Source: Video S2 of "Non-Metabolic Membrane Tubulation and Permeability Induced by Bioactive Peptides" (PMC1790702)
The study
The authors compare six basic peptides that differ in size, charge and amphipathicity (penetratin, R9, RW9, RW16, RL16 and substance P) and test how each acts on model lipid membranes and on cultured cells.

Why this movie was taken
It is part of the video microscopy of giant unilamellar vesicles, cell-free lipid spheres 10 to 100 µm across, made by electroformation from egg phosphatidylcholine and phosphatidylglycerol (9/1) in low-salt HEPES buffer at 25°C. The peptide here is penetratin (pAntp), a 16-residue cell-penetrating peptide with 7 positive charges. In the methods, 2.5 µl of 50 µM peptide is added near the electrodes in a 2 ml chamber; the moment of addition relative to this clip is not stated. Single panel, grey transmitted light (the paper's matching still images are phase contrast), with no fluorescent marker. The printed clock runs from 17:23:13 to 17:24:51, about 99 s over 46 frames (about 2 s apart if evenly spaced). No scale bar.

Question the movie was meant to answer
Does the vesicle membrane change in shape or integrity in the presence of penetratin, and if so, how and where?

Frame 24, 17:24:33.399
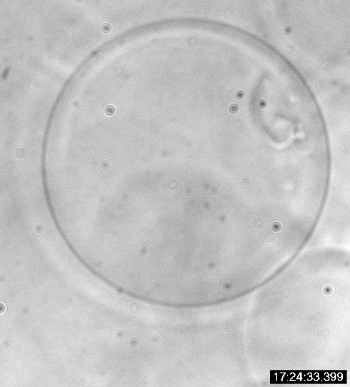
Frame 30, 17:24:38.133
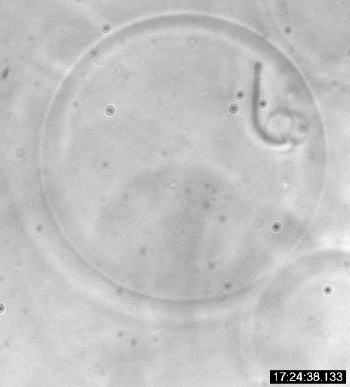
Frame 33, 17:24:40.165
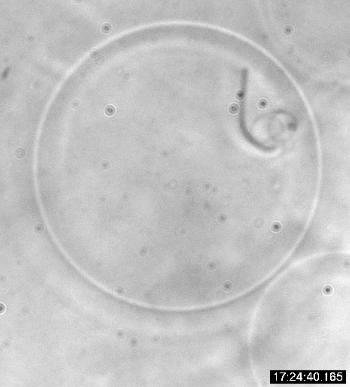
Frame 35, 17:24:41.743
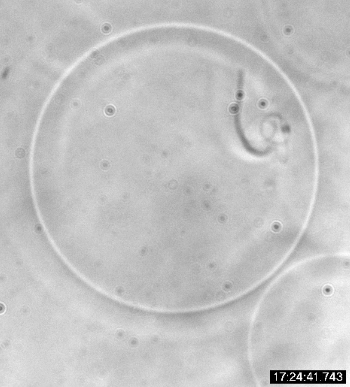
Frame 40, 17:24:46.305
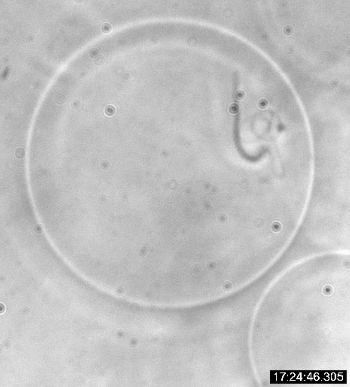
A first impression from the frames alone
The supposed free tip keeps a constant distance from the vesicle's centre while sliding around it, so it may be the root or a wall contact. By-eye positions put the tip at roughly four fifths of the radius in every clear frame from 20 to 46, although the arm straightens, bends and lengthens. Its bearing from the vesicle's centre nevertheless shifts by about ten degrees in a steady direction. A loose end in the lumen need not keep a fixed radius. On a sphere, a point projecting at four fifths of the radius lies on the membrane if it sits about 0.6 radius above or below the equator. The tip could therefore be where the tube meets the upper or lower cap, with the lipid-fluid root sliding in the membrane. The compact tip in frames 29 to 31 and its pale contrast in frame 46 would fit a segment turning out of plane. The difficulty is that the arm is sharp together with the rim from frame 33, which favours a depth near the equator.

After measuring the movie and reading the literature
Tube tip's steady radius doesn't prove wall contact
In one vesicle, the end of a penetratin-induced lipid tube stays near four fifths of the vesicle's radius while drifting around it, but this does not show that the end is the tube's root, because in another movie the far end of a tube visibly rooted at the rim also drifts around at a roughly, though less tightly, steady radius.

The decisive test, showing whether the tube's end is closed and clear of the membrane, needs optical sections that do not exist. What follows concerns one tube in one vesicle.

The first reader saw that the far end of the tube's long arm keeps the same distance from the vesicle's centre while sliding round it, and suggested that this end is the root, or touches the membrane above or below the focal plane.

The geometry is real. With the rim fitted in every frame, all 27 tip positions in frames 20-46 lie at 0.80-0.86 of the radius (mean 0.823, SD 0.016), while the bearing moves about 12.5 degrees. It has limits. In frames 12-18 the visible end lies at 0.75-0.84. Later wobble is partly loss of contrast at the end. The vesicle's centre is not special, since 17% of trial centres do better. The root cluster turns the same way, so part of the drift is shared.

The step from steady radius to root is not supported. In Video S4 a tube is visibly rooted at the rim, so its far end cannot be its only root. That end, traced automatically in 14 frames, stays at 0.70 of the radius while its bearing shifts 25 degrees or more. Its SD is 0.031, twice that of the penetratin tip, and it too could touch a cap. The control therefore weakens the inference without settling it.

Depth leans the same way. A membrane point at 0.82 R would sit about 80 px out of the equatorial plane, yet in frames 29-44 rim and arm end are narrow together, whereas refocusing in Video S1 spreads the rim to 10-14 px. Against this, the tip is fainter than the arm in 35-44 and inverts in 45-46, the rim is mildly defocused, and in S4 a tube end stays narrow whether the rim is broad or not. The tube also first shows beside a node near the rim and lengthens away from it. The pale arc near the tip behaves as a focus fringe.

The source paper says tubes grow and move inside vesicles; its Figures 2 and 3 show tube ends inside the outline, and Figure 8F draws a closed end. Sliding nanotube orifices are reported at condensate interfaces. The best reading is an ordinary free tube end, about 72% likely, with a sliding root at about 11%.

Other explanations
1. Root or attached end sliding in the upper or lower cap (first reader's reading). About 11%. For: steady radius and tangential drift, tighter than in the S4 tube; fading and contrast flip of the tip; mobile nanotube orifices exist elsewhere. Against: tip and rim sharp together in 29-44, first appearance from the other end, radius 0.75-0.84 in frames 12-18.
2. Free tip lightly touching or confined by the wall out of plane. About 12%. For: same geometry as rival 1, and not excluded without a z-stack. Against: the same depth argument; a 23-29 px gap to the visible rim throughout 29-46.
3. The tip rides on a real inner surface, the pale arc inside the rim. Under 3%. The arc jumps 0.90 to 0.85 R when the rim contrast inverts (frames 28-29) and moves 0.95 to 0.80 R over the movie, so it behaves as a focus fringe. Tip and arc are close in 34-46 but differ at 20-24 (arc 0.90, tip 0.84-0.855).
4. Picking or visibility: shifts the radius by up to 0.04 R but does not create the pattern.
5. Rotation of the whole tube cluster: a contributor, about 4-6 of the 8.4 degrees in frames 29-46; not a full account, because the arm also straightens.

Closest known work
Nearest: PMC1790702 (source, opened in passages and figures): inward tubes that grow and move in penetratin-treated vesicles. Left as new: only the measured steady radius and bearing drift of one tip.
PMC11214096 (opened, passages): orifices of nanotubes adsorbed at a liquid-liquid interface diffuse along the contact line on the mother vesicle. Nearest to a sliding root; differs in needing condensate droplets and having no peptide.
PMC2276244 (opened, passages): penetratin makes inward tubes in PC, DOPC and PC/PG vesicles; nothing on tip or root position in the passages read.
PMC6081385 (opened, passages): electroformed DOPC/DOPG vesicles form inward nanotubes on deflation without peptide; no tip tracking there.
PMC5264427 (opened, passages): influenza C M1 makes stiff inward tubules in charged vesicles.
PMC3705284 (opened, passages): melittin deforms liposomes; no matching tip behaviour found.

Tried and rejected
First rim fit had too tight a centre search and failed from frame 21; refitted by tracking. High-gain sheets saturated and were replaced by stretched crops. The automatic tip trace drifted on the hook in frames 19-27, so hand picks were used. Pale arc as a real inner surface: tested, rejected. Vesicle centre as a special centre of constancy: negative. My first S4 figure (SD 0.022) came from hand picks and left out frame 64; the automatic trace with all 14 frames gives 0.031, and the claim was weakened accordingly.

